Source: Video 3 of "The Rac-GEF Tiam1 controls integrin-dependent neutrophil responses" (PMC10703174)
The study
The authors compare primary bone-marrow neutrophils from wild type and Tiam1-deficient mice, testing adhesion, migration, bacterial killing and Rac signalling. Mice lacking other Rac-GEFs (Dock2, or Prex1 and Vav1) are used for comparison.

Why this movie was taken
To view Rac activity in live adherent cells. All neutrophils carry the Raichu-Rac FRET reporter. They were primed with GM-CSF and TNFα, plated on the β2-integrin ligand ICAM1 with 0.75 µM fMLP for 60 min, then filmed by ratiometric TIRF-FRET, which shows only the basal surface touching the substrate. Colour is the FRET ratio: white/red is high Rac activity, blue is low. Four panels side by side: wild type (left), Tiam1–/– (second), then probably Dock2–/– and Prex1–/– Vav1–/– (the available legend is cut off; this order is inferred from the paper's figure). One frame every 5 s for about 2 min. The white scale bar's length is not given in the available text.

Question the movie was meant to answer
How do the level and distribution of Rac activity at the basal surface compare between the genotypes over time?

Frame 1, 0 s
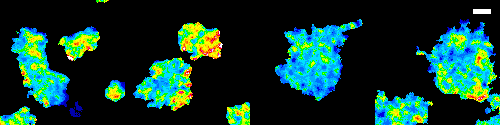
These neutrophils are spread on ICAM1, which engages their β2 integrins, after an hour with the chemoattractant peptide fMLP, acting through Gi-coupled formyl peptide receptors. Both inputs converge on Rac-GEFs, which load Rac with GTP; GAPs reverse this. Active Rac drives branched actin assembly for spreading and protrusion, and supports the NADPH oxidase. In Raichu-Rac, GTP loading makes a Rac moiety bind a PAK domain, raising FRET, so the ratio reports the local GEF-GAP balance rather than the amount of endogenous Rac. The genotypes ask which GEF supplies, shapes or restrains that activity at the adherent surface.

At the outset every cell is already attached, and Rac activity is patchy. The elongated wild type cell has active patches along its body and one margin and a quieter lower end, suggesting polarity, while its smaller neighbours are more active overall. The Tiam1–/– cells do more than retain Rac activity: the large one, concentrating it along one edge, averages slightly above the elongated wild type cell, and the one above averages well above the small wild type cell, so losing Tiam1 may raise basal Rac. The presumed Dock2–/– cell is low almost throughout yet broadly spread, with a process. The presumed Prex1–/– Vav1–/– cell is intermediate, with strong foci along its lower margin but a quiet upper fringe. With so few cells, these differences may be individual variation.

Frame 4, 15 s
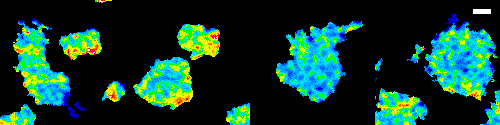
Each cell holds roughly its own overall Rac level while its small foci are replaced between frames. Most foci do not outlast 5 s, so either GEFs and GAPs turn Rac over faster than this sampling or part of the flicker is ratio noise. A steadier pattern lies beneath: the elongated wild type cell's lower end stays quieter than its body.

The large Tiam1–/– cell narrows its edge-wide activity toward its lower corner and briefly extends an active process on the opposite flank at 10 s, so confining Rac does not require Tiam1. Several cells, however, have their active margins facing the same way, so a small offset between donor and FRET images may add to these biases. The presumed Prex1–/– Vav1–/– cell loses its flank focus by 5 s but keeps the one at its lower edge. That cell's neighbour pushes out a lobe with an active rim by 5 s, carries an intense rim focus at 10 s and partly withdraws by 15 s; the sampling cannot say whether Rac started the lobe.

The presumed Dock2–/– cell stays low and spread, yet carries an intense focus near the tip of its process at 10–15 s, so the remaining GEFs can probably still act locally.

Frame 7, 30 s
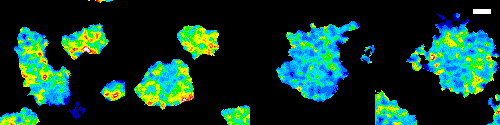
Rac activity and contact fall together in the neighbour of the presumed Prex1–/– Vav1–/– cell. Its flank lobe, already shrinking at 15 s, grows quieter as it narrows, is largely quiet by 25 s and is gone from the basal surface by 30 s, while the remaining body keeps active patches. Probably, GAPs outpacing GEFs there let branched actin and β2-integrin adhesion fail, although a membrane already lifting out of the TIRF field could also give an unreliable low ratio.

The main cell of that genotype nearly loses its lower focus by 30 s and gains an intense one on its flank, facing a patch of membrane that has enlarged its contact, so its activity shifts between sites.

The large Tiam1–/– cell still has its highest rim activity at its lower corner, while the upper Tiam1–/– cell reduces its contact area by about a tenth yet stays highly active. The small wild type cell shifts sideways and enlarges its contact, yet its strongest foci stay on its lower side, not its advancing edge. The presumed Dock2–/– cell remains low, spread and nearly stationary as its process tip quietens.

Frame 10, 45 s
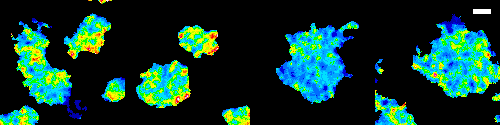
The small wild type cell extends new basal contact where Rac activity is relatively low. By 35 s it reaches out from its upper corner with a mostly quiet lobe, which broadens by 40 s with brief foci at its edge and is mostly modest again at 45 s; its contact area is then over 40% larger than at 0 s. The strongest activity stays on the opposite margin, so basal Rac is not simply highest where the cell advances. That margin's Rac may support adhesion or actin turnover, although new membrane still settling into the TIRF field could give an unreliable ratio.

The presumed Prex1–/– Vav1–/– cell behaves differently: its flank focus at 30 s precedes closure of the gap to the separate patch by 35 s, consistent with local Rac promoting contact without these GEFs. Its lower focus also returns at 35 s, then fades by 45 s as the joined lobe tapers.

The large Tiam1–/– cell's lower corner weakens at 35 s but remains the most active part of its rim, then strengthens again, while its contact area shrinks. The elongated wild type cell's upper end frays into low-activity processes, probably poorly adherent membrane. The presumed Dock2–/– cell remains low and spread.

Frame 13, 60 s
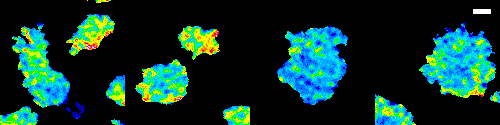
Rac activity and contact stability come apart in the presumed Prex1–/– Vav1–/– cell. Its quiet upper fringe breaks into fragments by 50 s and is mostly gone by 55 s, linking low Rac to weak contact there, or to membrane leaving the TIRF field. Yet the tapering flank lobe also retracts by 55 s, despite an intense focus at 50 s, so brief local Rac activation does not secure adhesion; contractility or integrin release may override it. Activity rebuilds along the lower margin by 55 s and is still there at 60 s, showing that this cell can re-form a bias without these GEFs.

In the elongated wild type cell, the lower end stays clearly quieter than the body, most strongly at 50 s, while remaining broadly attached, so a weak polarity is maintained. The large Tiam1–/– cell keeps its lower-corner activity but spreads it toward the opposite corner as its contact area shrinks by about a tenth. The presumed Dock2–/– cell loses its upper process by 50 s but stays low and spread, so broad contact is compatible with low basal Rac.

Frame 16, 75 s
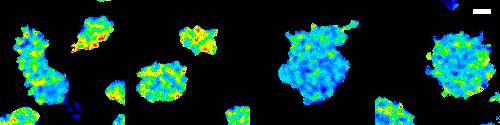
Small Rac foci keep turning over, but some cells hold a favoured margin beneath them. The large Tiam1–/– cell has activity along the lower half of its rim at 70 s, and by 75 s its lower margin is weaker while a band crosses its upper half. Even then its lower corner remains the most active part of the rim, and its overall level is not clearly reduced, so GEF activity without Tiam1 can redistribute without losing its main site.

The presumed Prex1–/– Vav1–/– cell narrows its flank lobe into a process with an active tip, which extends until 70 s and is mostly withdrawn by 75 s. Local Rac again accompanies extension without securing contact. Its lower corner focus survives throughout, while its total contact area shrinks by about a tenth.

The presumed Dock2–/– cell regains an upper process by 65 s, where it lost one earlier, modestly active along part of its length. Low basal Rac still permits protrusion, or settling of existing membrane, at a repeatedly used site.

The elongated wild type cell keeps its lower end quiet, bordered by an active band at 75 s.

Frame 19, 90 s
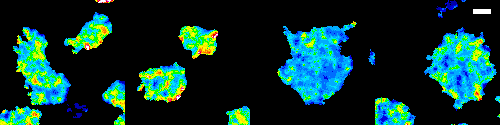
Rac activity strengthens again at favoured margins. The large Tiam1–/– cell disperses its upper band by 80 s and raises strong activity along its lower margin at 85 s, intense by 90 s as the upper band returns. Its contact area meanwhile shrinks by about 15% and its flank becomes notched, so high Rac on one side does not preserve contact elsewhere.

The small wild type cell extends a quiet process by 80 s, beside a tip that was intensely active at 75 s. The process lights up at 85 s and cools by 90 s, so Rac may reinforce new contact after nearby activation.

The presumed Prex1–/– Vav1–/– cell keeps its lower corner focus and lights more of its lower margin at 85 s. A lobe then emerges from that margin by 90 s, with only modest activity of its own.

The elongated wild type cell's lower end becomes slightly more active at 80 s, dips at 85 s and recovers at 90 s, so its contrast with the body is weak here. The low-activity fragments beyond it stay in place, probably trailing membrane. The presumed Dock2–/– cell gains another process while staying low.

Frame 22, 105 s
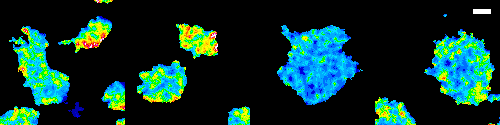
Rac activity is strengthening on one side of the small wild type cell. Foci line its lower margin at 95 s, merge into a broader active zone by 100 s and are intense at 105 s, while the opposite end stays quieter. Its earlier process withdraws by 100 s, leaving an active corner, and a longer, thin, modestly active one extends from that corner by 105 s, consistent with Rac priming protrusion there.

The presumed Prex1–/– Vav1–/– cell broadens its lower lobe by 95 s as a flank band lights up, then loses that band by 100 s. Its lower corner focus fades at 100 s as a neighbouring active patch comes to adjoin it, and a wider, milder active region occupies that corner by 105 s. Contact might locally stimulate the remaining GEFs, but this is one encounter.

The presumed Dock2–/– cell loses an active-tipped process between 100 and 105 s, while its low-activity flank keeps spreading outward. The large Tiam1–/– cell's lower corner drops sharply at 95 s, though it is still the most active part of the rim, and partly recovers by 105 s.

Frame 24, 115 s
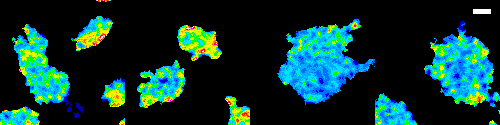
The presumed Dock2–/– cell keeps spreading with low Rac while its upper process again switches Rac on strongly. By 110 s it extends two processes. The upper one carries a small focus that becomes an intense spot near its tip by 115 s, comparable to those there at 10–15 s, while the flank process stays quiet yet keeps its contact. The cell's contact area is now about 20% larger than at 0 s. Remaining GEFs can therefore probably produce local bursts, but strong basal Rac is not needed for every extension. Settling of existing membrane remains possible.

Tiam1–/– cells also combine protrusion with high Rac: the upper cell gains a lobe and one at the field edge extends an intensely active tip by 115 s. The large cell's margin becomes notched, while its lower side keeps foci.

The small wild type cell draws in both of its thin processes and loses about a tenth of its contact area, although its lower margin stays intensely active, so that Rac does not hold its footprint.

The presumed Prex1–/– Vav1–/– cell retains lower activity but sends out a quiet process at its opposite end; the patch adjoining its lower corner is less active than at 100 s, so contact does not sustain Rac there.

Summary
Chemoattractant and β2-integrin signals drive Rac-GEFs, GAPs oppose them, and the Raichu-Rac ratio reports that balance at the adherent surface. The main neutrophils were attached at 0 s and stayed attached, each near its own Rac level, while most small foci did not outlast one frame (5 s). The elongated wild type cell kept its lower end quieter than its body throughout, by a varying margin. Its small neighbour spread by about half by 40 s through a quiet lobe, then shrank again (40–115 s) while its opposite margin stayed active. The large Tiam1–/– cell kept its lower corner as the most active part of its rim in every frame, with dips (35, 75, 95 s), as its contact area fell by about a third. The presumed Dock2–/– cell had the lowest Rac yet enlarged its contact by about 20%, with intense process-tip foci at 10–15 and 115 s. The presumed Prex1–/– Vav1–/– cell lost and re-formed marginal foci; one preceded contact at 30–35 s, but another did not prevent retraction at 50–55 s. Rac activity was therefore not a general marker of the next protrusion.

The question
The movie shows a consistent order but cannot prove it. On its 15-step ratio scale, basal Rac averages about 6.2 for Tiam1–/–, 5.5 for wild type, 4.9 for the presumed Prex1–/– Vav1–/– cells and 4.3 for the presumed Dock2–/– cell, and Tiam1–/– exceeds wild type in every frame (0–115 s). The excess also appears when the two large cells are compared (5.8 against 5.2) and is smaller for the two small whole cells (7.0 against 6.6). This fits the movie's legend, that Tiam1 limits basal Rac activity, and shows Tiam1 is not needed to produce or localise it. Activity is higher at the rim than inside in the large Tiam1–/– cell (0–115 s), but not in the elongated wild type cell; the presumed Prex1–/– Vav1–/– cell has an active lower and a quiet upper margin, with no overall rim excess. Each genotype has only one to a few cells, frames of one cell are not independent, and two labels are inferred. A related study found normal whole-cell Rac in all these genotypes on ICAM1 with fMLP (PMC10293741), so neither the Tiam1 excess nor the Dock2 deficit can be generalised from this movie alone.

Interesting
First, margins about to advance are slightly less active than stationary margins of the same cell, in all six large or whole cells measured (0–115 s). Contact may advance with little basal Rac, or Rac may rise and fall within 5 s. Confidence is moderate, because freshly settling membrane gives an unreliable ratio; film at 1 s with an actin marker and a non-binding reporter.

Second, the presumed Dock2–/– cell spreads further while its already low ratio drifts down (0–110 s), and its process tip lights repeatedly (10–15, 115 s). Spreading may need little basal Rac, with other GEFs giving local bursts; on glass, Dock2–/– neutrophils likewise had low Rac without reduced spreading (PMC10293741). The observation is clear in this one cell and the GEF interpretation uncertain; test with Rac inhibition and combined GEF loss.

Third, the large Tiam1–/– cell keeps one favoured corner for the whole movie (0–115 s). Adhesions or receptor clusters could hold this position, but five of seven cells, across three genotypes, have their active margins facing much the same way, so a shared cue or an offset between donor and FRET images could contribute. Persistence is well supported, its cause speculative; check channel alignment with a non-binding reporter and co-image integrins and actin.

